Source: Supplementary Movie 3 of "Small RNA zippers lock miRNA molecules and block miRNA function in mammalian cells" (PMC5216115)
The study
The authors design LNA-modified DNA oligonucleotides ("zippers") meant to bind two copies of a microRNA end to end, and test in human breast cancer cell lines what they do to microRNA levels and cell behaviour. One target is miR-221, reported earlier to promote migration of these cells.

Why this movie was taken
It is one of three scratch-wound movies (control oligo, miR-221 zipper, miR-221 Δzipper). Here MDA-MB-231 cells were transfected with the Δzipper, a version lacking the one-nucleotide gap between the two bound microRNA molecules. A confluent monolayer was scratched with a pipette tip (linear wound, stated as about 300 µm wide), washed, and kept in medium with 0.1% serum. Single panel, transmitted light, no fluorescent marker; the cell-free band is the wound. One image every 15 min for 48 h. The printed scale bar appears to read 0 to 250 µm, though it is hard to read and does not fit well with the stated wound width.

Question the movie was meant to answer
How do cells given the Δzipper behave at the wound over 48 h, for comparison with the other two conditions?

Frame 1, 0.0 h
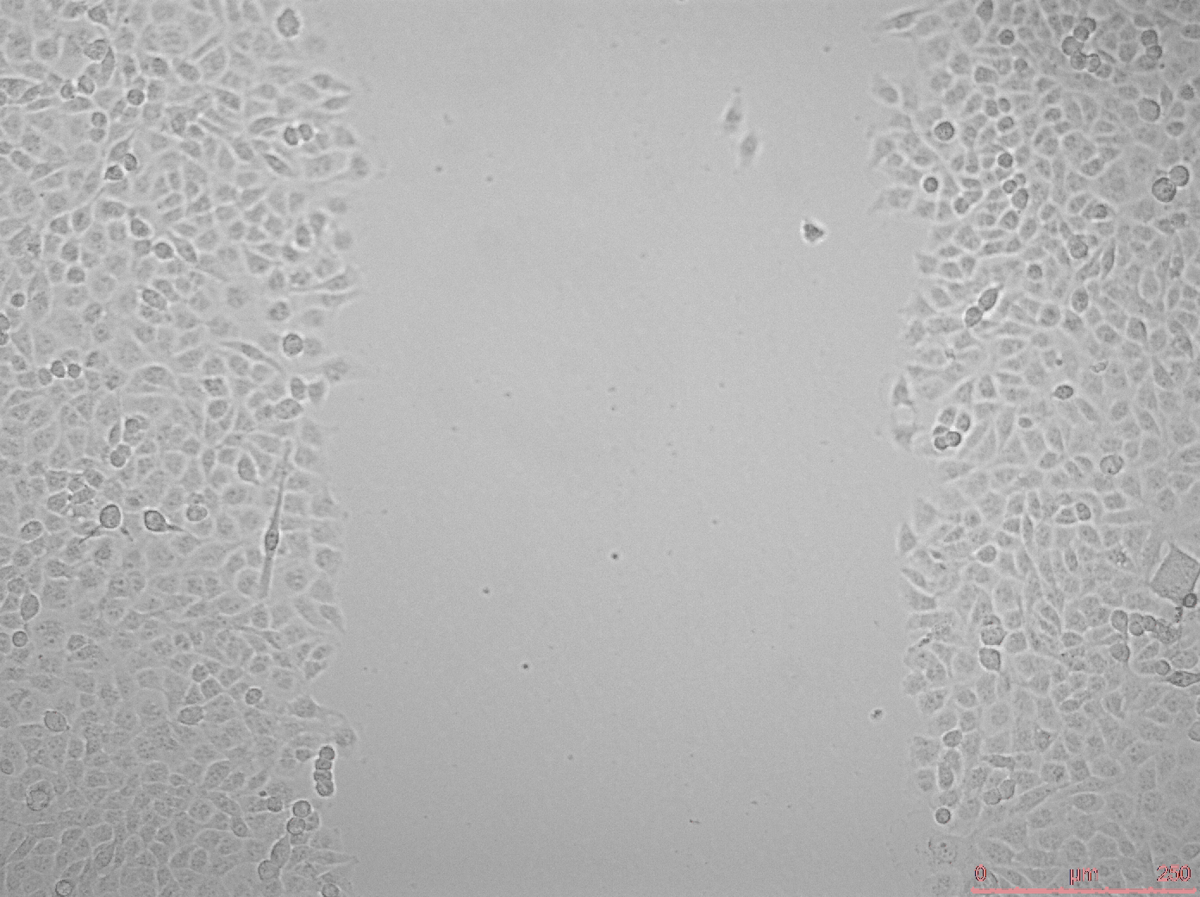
MDA-MB-231 cells are mesenchymal-like breast cancer cells. From other work, they have little E-cadherin, so they tend to invade open space as loosely connected individuals rather than as a tight epithelial sheet. Scratching frees edge cells from contact on one side; they normally respond by polarising, pushing out actin-driven lamellipodia, gripping the substrate through integrins and pulling up the rear with myosin. miR-221, reported to promote this migration, represses target mRNAs. The Δzipper lacks the one-nucleotide gap between its two miR-221 sites, so the movie asks how cells carrying this altered design move; the gap cannot itself report miR-221 levels. Serum at 0.1% should restrain proliferation, though division may still contribute to filling.

At this moment the two monolayers are dense, with polygonal and spindle cells packed together, and they face each other across an almost empty wound. Invasion has barely begun: the margins are ragged, and a few border cells already taper into the space, either early protrusions or shapes left by the scratch. Two faint spread cells and a compact one sit in the gap, probably survivors of the scrape. Rounded cells scattered over both sheets could be mitotic, loosely attached or dying; one frame cannot distinguish these.

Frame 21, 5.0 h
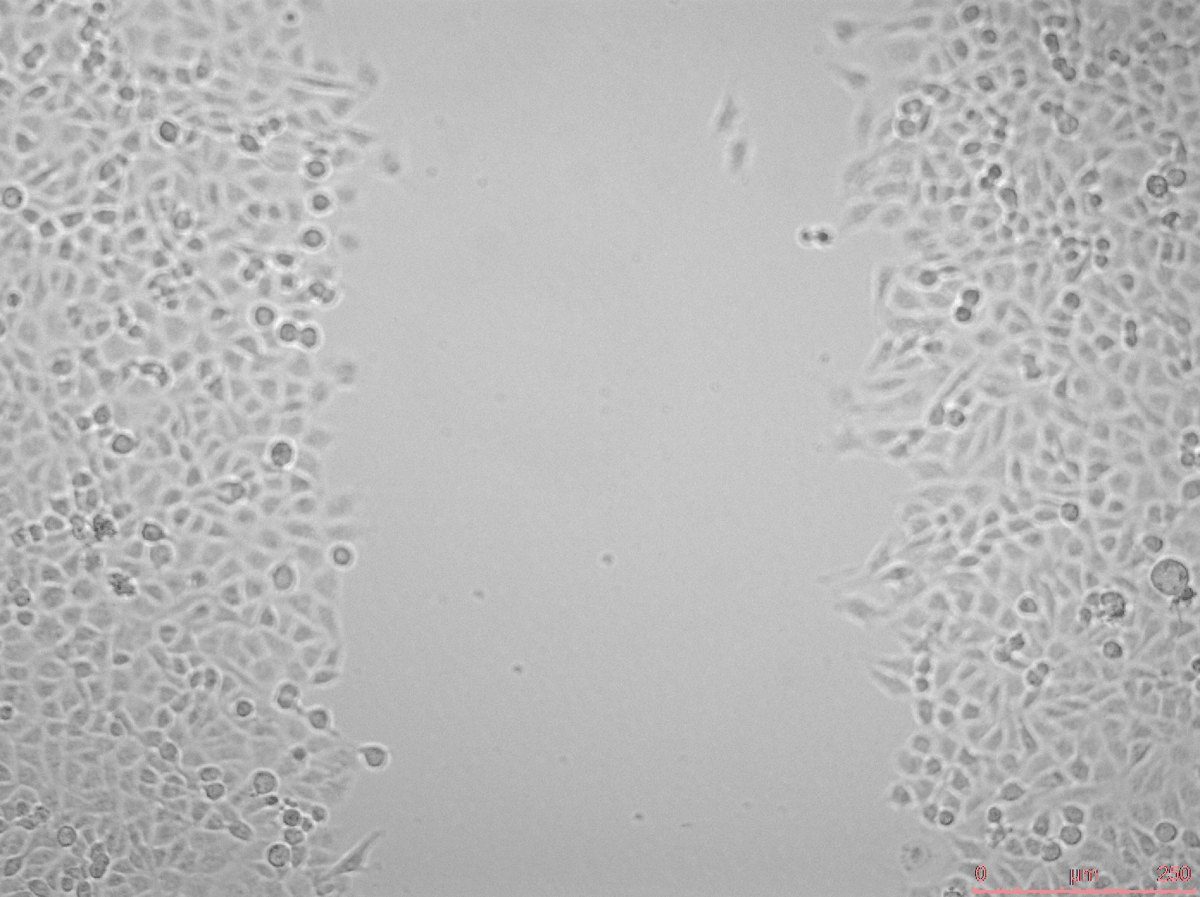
The cells bordering the wound have polarised and started to invade on both sides, each margin gaining about 20 µm on average, roughly half a cell length. On the wound side that carries the stray compact cell, the gain is concentrated in a few ragged tongues that have advanced about a cell length, with border cells and several rows behind them stretched toward the space, while stretches between tongues have hardly moved. Cells following in loose files suggests that freed space orients followers as well as leaders, probably through Rac-driven protrusion and myosin-driven rear retraction; slight defocus hides the lamellipodia themselves. The opposite margin has crept forward in shorter steps, with single cells reaching out rather than deep tongues and several rounded cells along its border, which may be damaged or dividing.

The compact cell in the gap became a two-lobed body at 4.2 h whose long axis swings between images. It was dark and irregular from the start and is smaller than the rounded cells in the sheets, so a loosely attached, blebbing or dying cell is more likely than a division. Its two spread neighbours barely moved, so attachment alone does not ensure migration. The Δzipper has not blocked early invasion, but its effect needs the other conditions.

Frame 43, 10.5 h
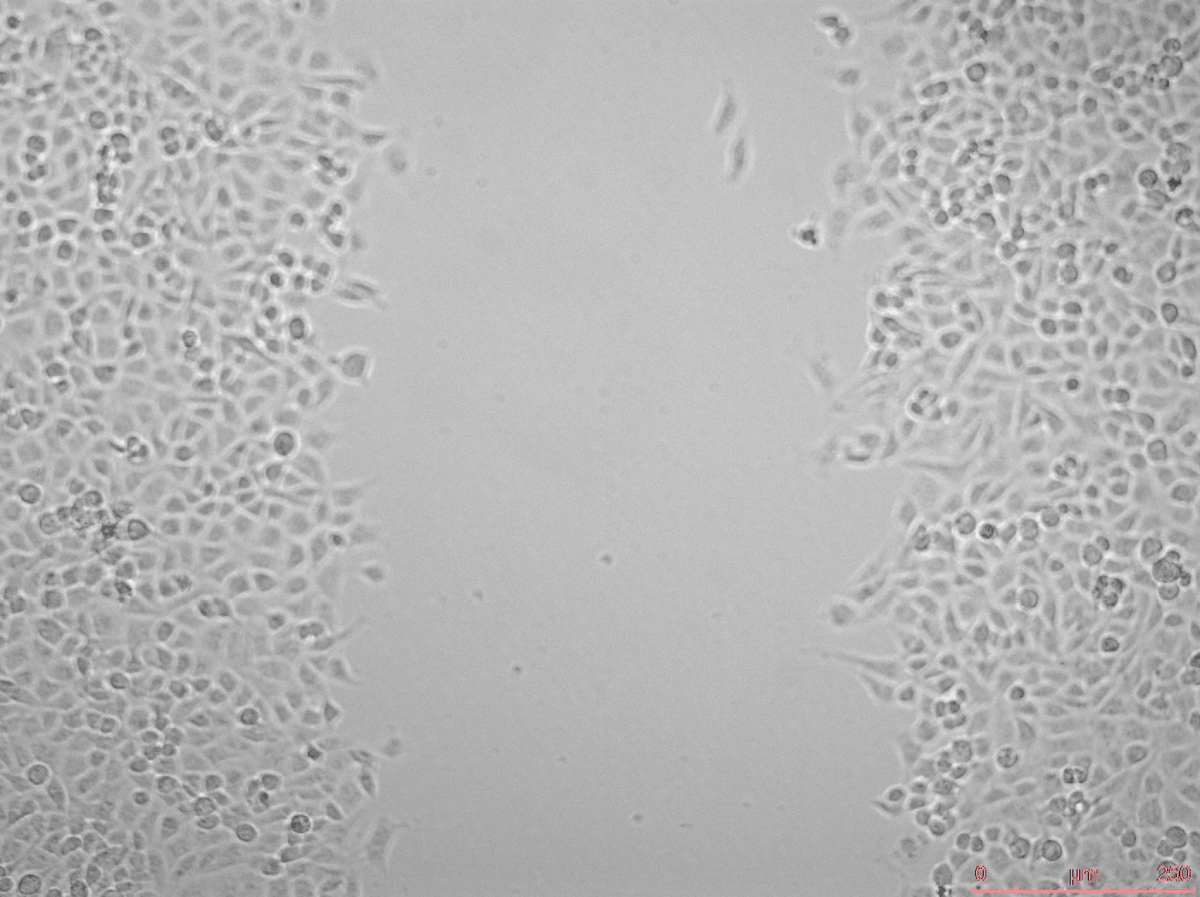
Invasion has slowed while proliferation continues. Since 5 h each margin has gained only about 10 µm on average, roughly half the earlier pace. The tongues on the more active margin have hardly advanced: their tips stretch and shift, but the cells behind do not move up in bulk. The opposite margin has gained perhaps a cell length in places, as more border cells polarise into short points. Protrusion is therefore still working, but it is poorly converted into net displacement, perhaps because of weak traction, slow rear release or low growth-factor drive in 0.1% serum.

A rounded cell at the slower margin became a pair by 6.8 h and then flattened, as expected of mitosis and re-spreading. Some rounded border cells there were thus probably dividing rather than damaged. Small rounded clusters have multiplied within both sheets, and two pairs near the tongues became clusters of about four, so crowding is rising without yet pushing the margin forward. The two-lobed body in the gap drew back into one dark, irregular body by 6 h without producing separate spread cells, which again points to a dying cell.

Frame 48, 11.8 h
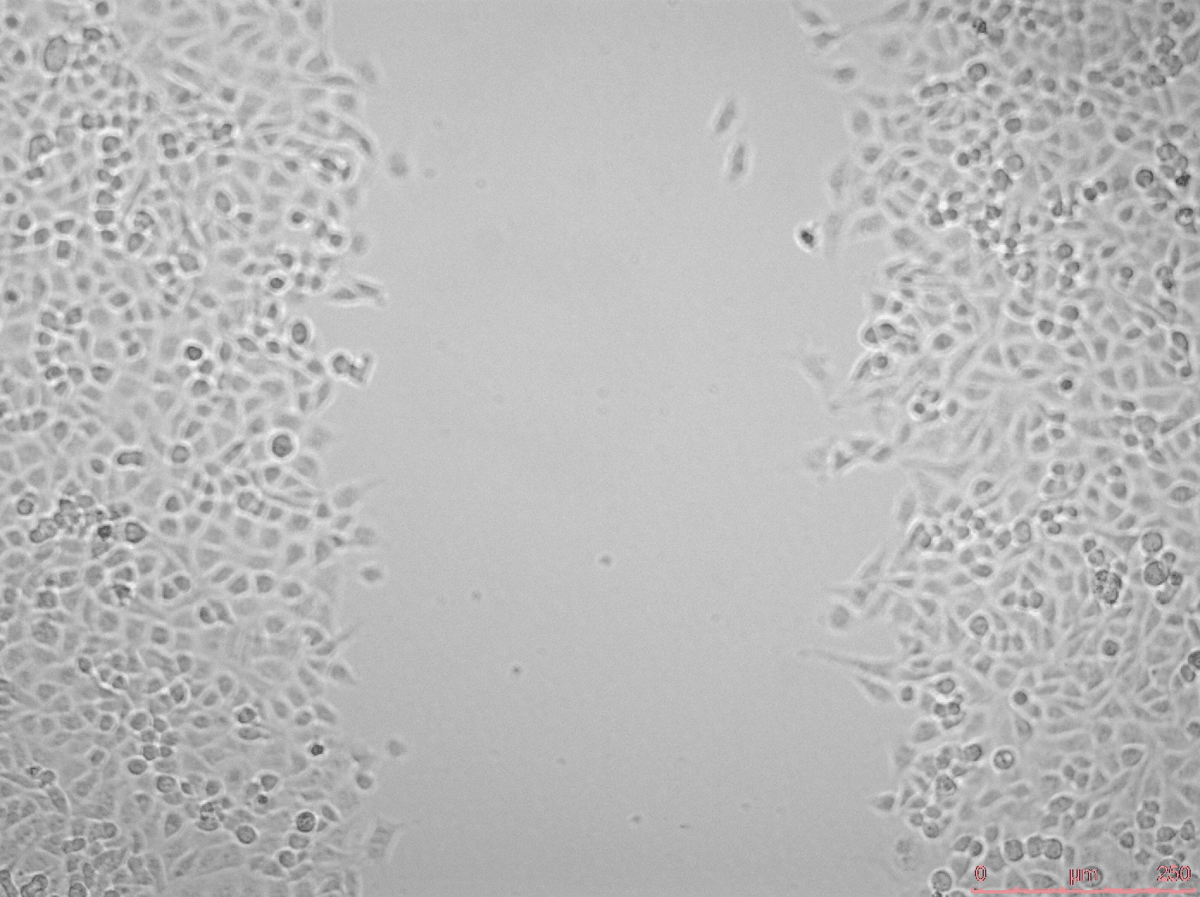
The cells are still dividing, including at the wound edge, while neither margin makes a clear net advance. On the slower margin, a border cell that had reached into the space drew in and rounded by about 10.8 h, stayed round until 11.2 h, and by 11.5 h was a joined pair whose daughters were already sending out short processes. That sequence fits mitosis: adhesions are partly dismantled and the cortex stiffens, so a leader cell pauses its migration and must re-spread before it can pull again.

Re-spreading is visible on the other margin too, where a compact cluster at the border flattened into separate, elongated cells and rounded cells at a tongue tip stretched out. Just behind, several large round cells gave way to smaller, more numerous ones, probably further divisions. Cell number is therefore probably rising without yet widening the sheets. The dark body in the gap condensed further and never re-spread, which favours death over division.

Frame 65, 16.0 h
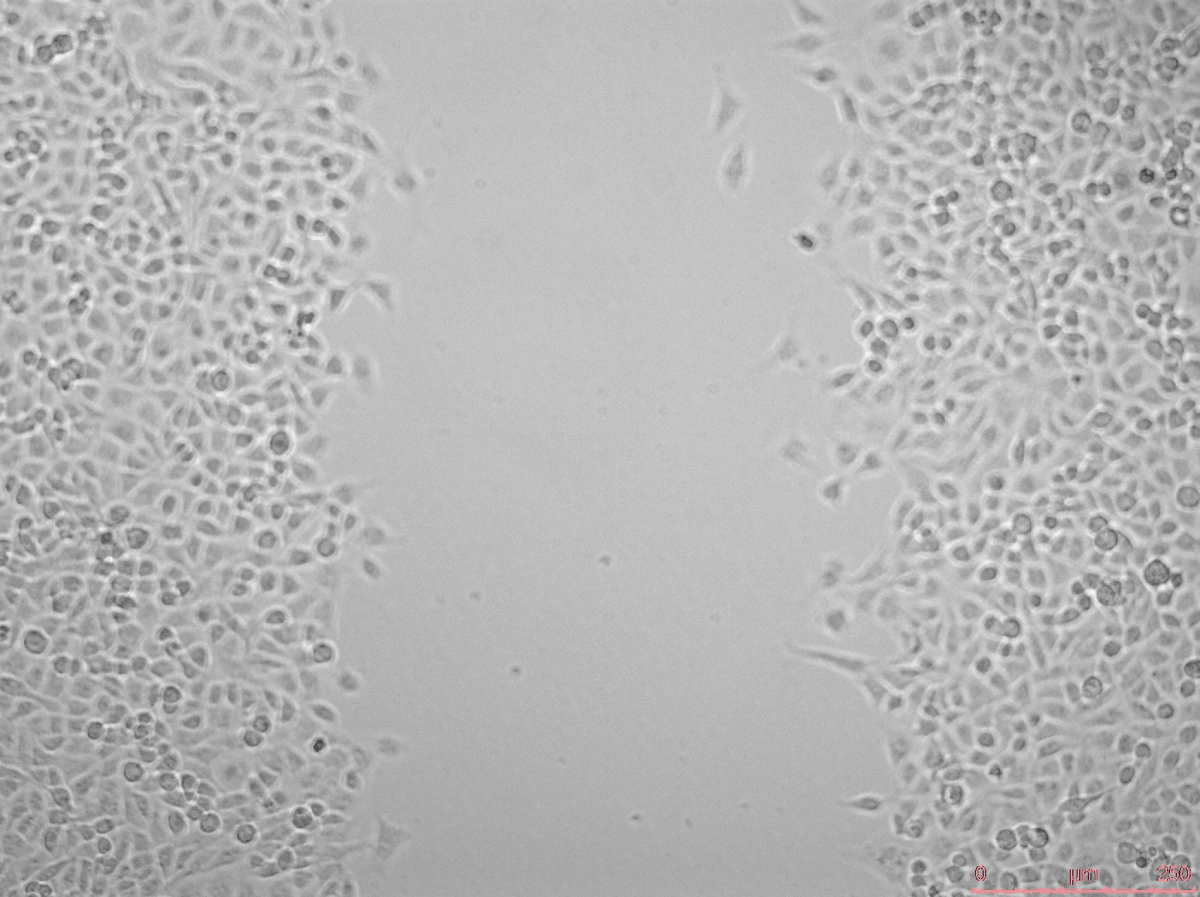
The foremost cells are loosening from their neighbours, while the sheets behind them advance only slowly: the gap narrowed by about 20 µm in 4 h, mostly from the more active side. On that margin, a tongue that was a compact chain at 11.8 h has opened into separate, angular cells, and a spread cell nearby has crept less than a cell length into the wound, trailing a thin process. This fits the weak cohesion known for this line: leaders can move without drawing followers along, so the coordinated files I described early on have not become sustained collective invasion. The two spread cells in the gap have reshaped, one sending out a long process, but scarcely moved, so protrusion still outpaces translocation.

Division continues: a cell just behind this margin stayed round from about 13.2 to 15.0 h and was a pair by 15.2 h. A nearby border cluster remains rounded throughout, perhaps through slow re-spreading or poor adhesion. On the slower margin, the recently divided cells have flattened, so re-spreading itself still works there.

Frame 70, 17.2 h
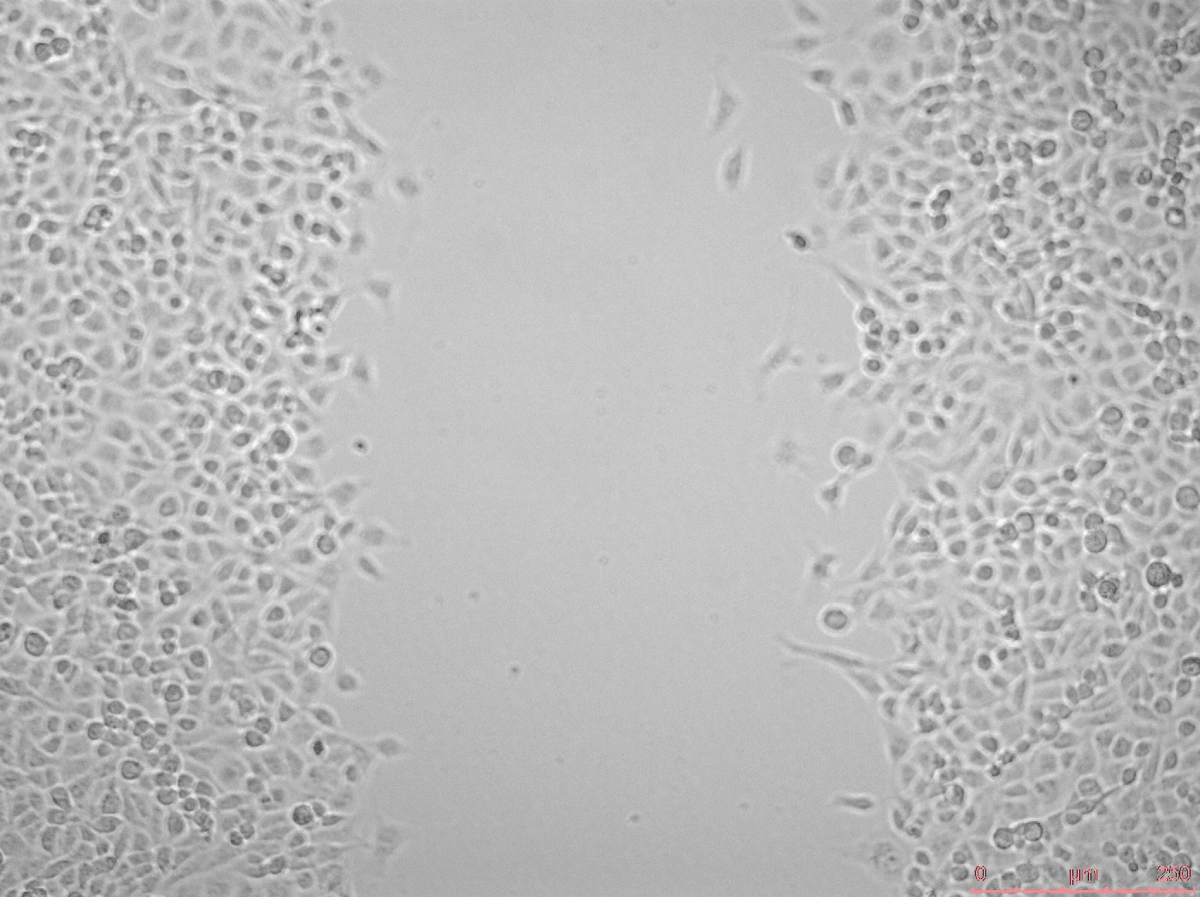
Two leader cells on the more active margin have stopped migrating and rounded up, while neither sheet makes a clear net advance. Both were angular and attached at 16.0 h, were large, smooth and round by 16.8 h, and remain single at 17.2 h. This fits mitotic entry, in which focal adhesions are largely dismantled and cortical tension rises; detachment is possible until daughters appear. If so, cycling temporarily takes pulling cells from the front, though other limits on movement must also act.

Ahead of this margin, a spread cell has stretched thin processes roughly parallel to the wound edge without moving forward, so its protrusions are active but not steadily aimed into the space.

Some cells are probably dying too. Deep in the same sheet, a rounded cell broke into irregular, bubbly pieces around 16.5 to 16.8 h, and a cluster near the slower margin became similarly fragmented. Apoptotic blebbing is likely, although vigorous blebbing during division can look alike. Cell loss may therefore offset some of the gain from division I described earlier.

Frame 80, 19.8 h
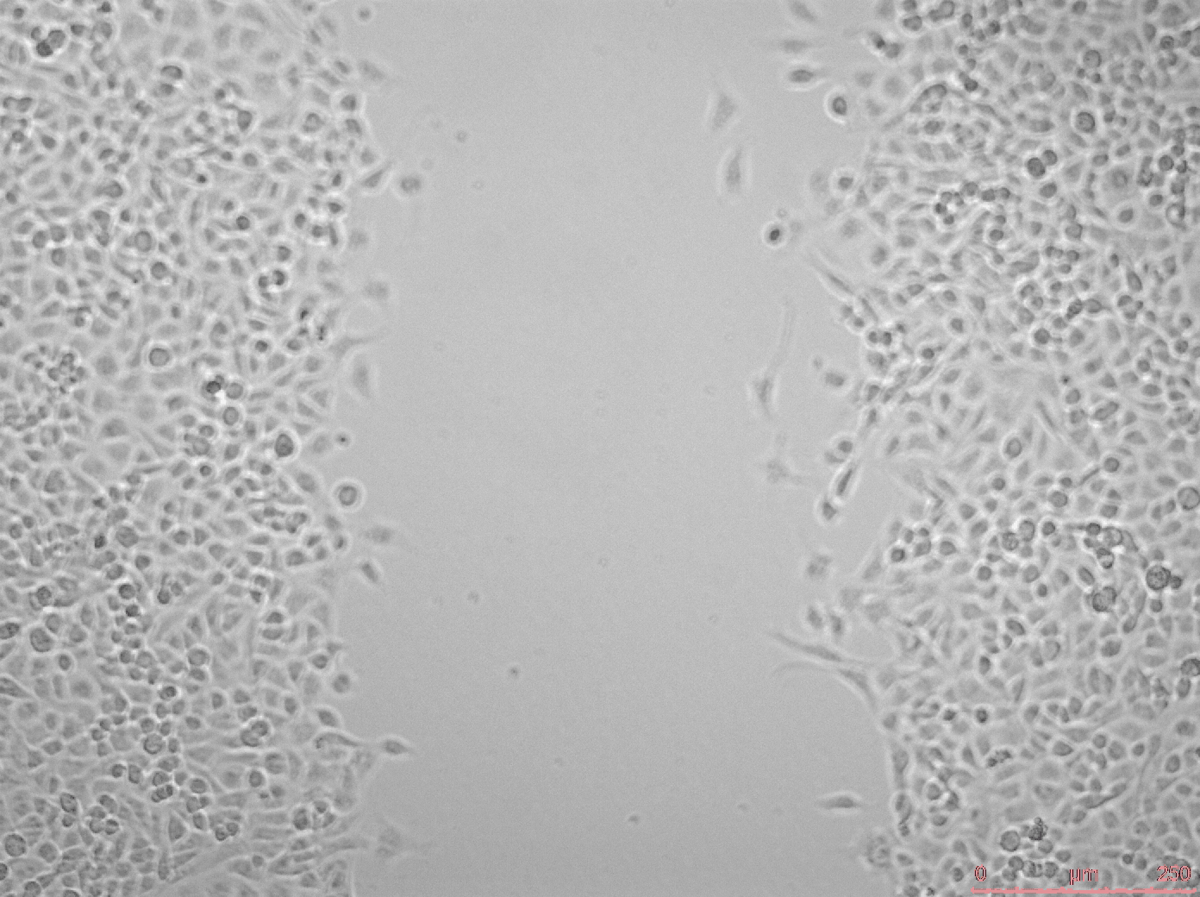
The two leader cells that rounded up at the more active margin were in mitosis, so detachment can now be ruled out. One was a joined pair by 17.8 h and the other by 18.5 h. By 19.8 h the first pair's daughters are beginning to flatten, while the second pair is still partly rounded. The daughters probably must rebuild focal adhesions before they can pull again, so division adds cells at the front but costs hours of traction.

The rounded border cluster nearby is also loosening, with several cells lengthening along the margin, which favours slow re-spreading over lasting poor adhesion. New border cells have rounded on both margins, probably further mitoses.

The sheets creep rather than stop: the gap narrowed by only about 10 µm in 2.5 h, a fraction of a cell. The spread cell ahead of the active margin has shifted slightly along the wound, trailing a long process, so it can translocate but is not steering into the space. Weak directional persistence, as well as division, probably limits closure.

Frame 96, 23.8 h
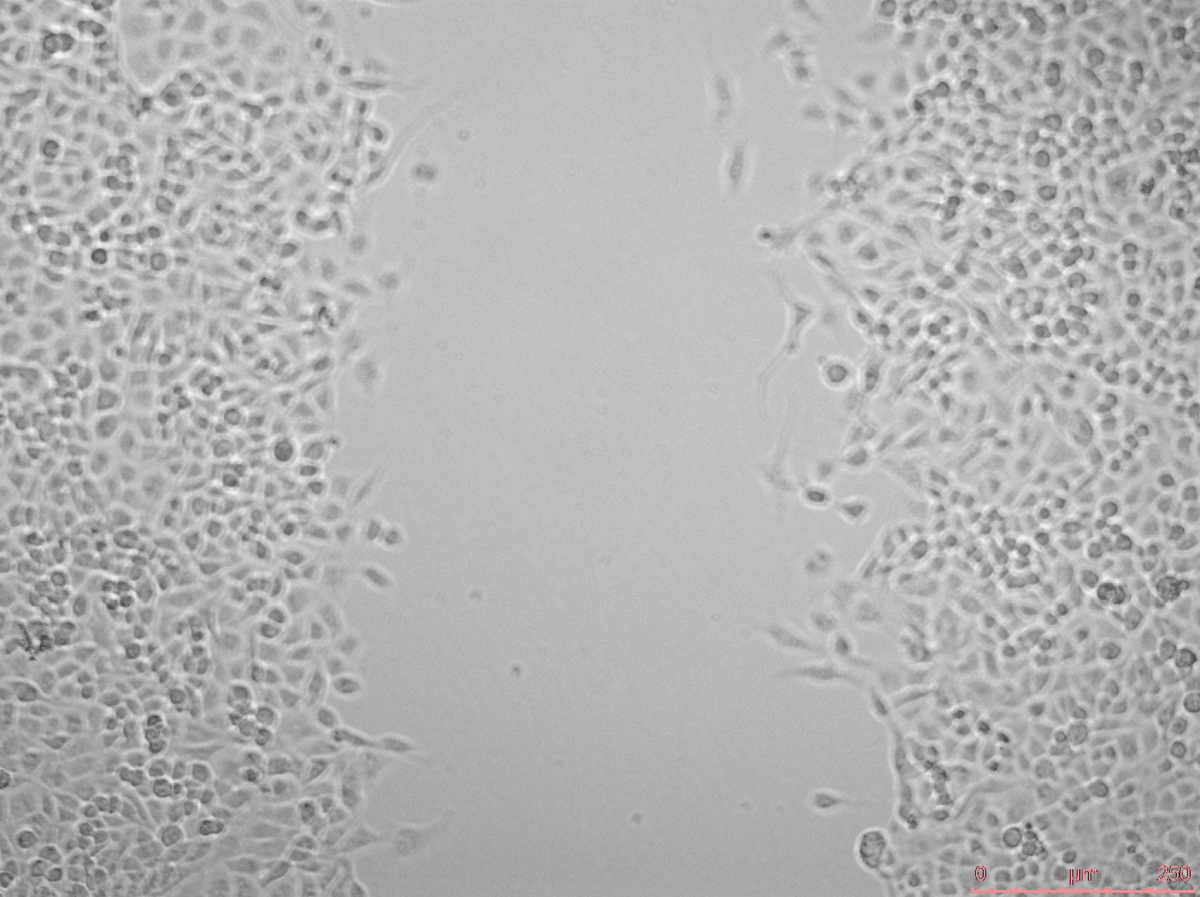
The sheets creep inward by less than a cell length, about 25 µm of gap in 4 h and mostly from the active side, while border cells keep cycling and those that move do so singly and often along the wound. The rounded border cells I flagged at 19.8 h were mostly in mitosis: one on the slower margin became a pair by 20.5 h and one on the more active margin by 21.0 h, both then flattening. Another cell on each margin rounded and divided by 23.8 h.

The tip of one compact tongue has come apart, leaving two cells just ahead of it by 21.8 h with little further progress, consistent with weak cell-cell adhesion. The spread cell in the gap moved a few body lengths along the wound, toward the long process I called trailing. That process was therefore probably its leading extension, or the cell reversed polarity; it ended slightly nearer the sheet. On the slower margin, a border cell extended a long, thin process from about 23 h without the sheet following.

A large border cell on the active side has become swollen and vesicular, possibly dying.

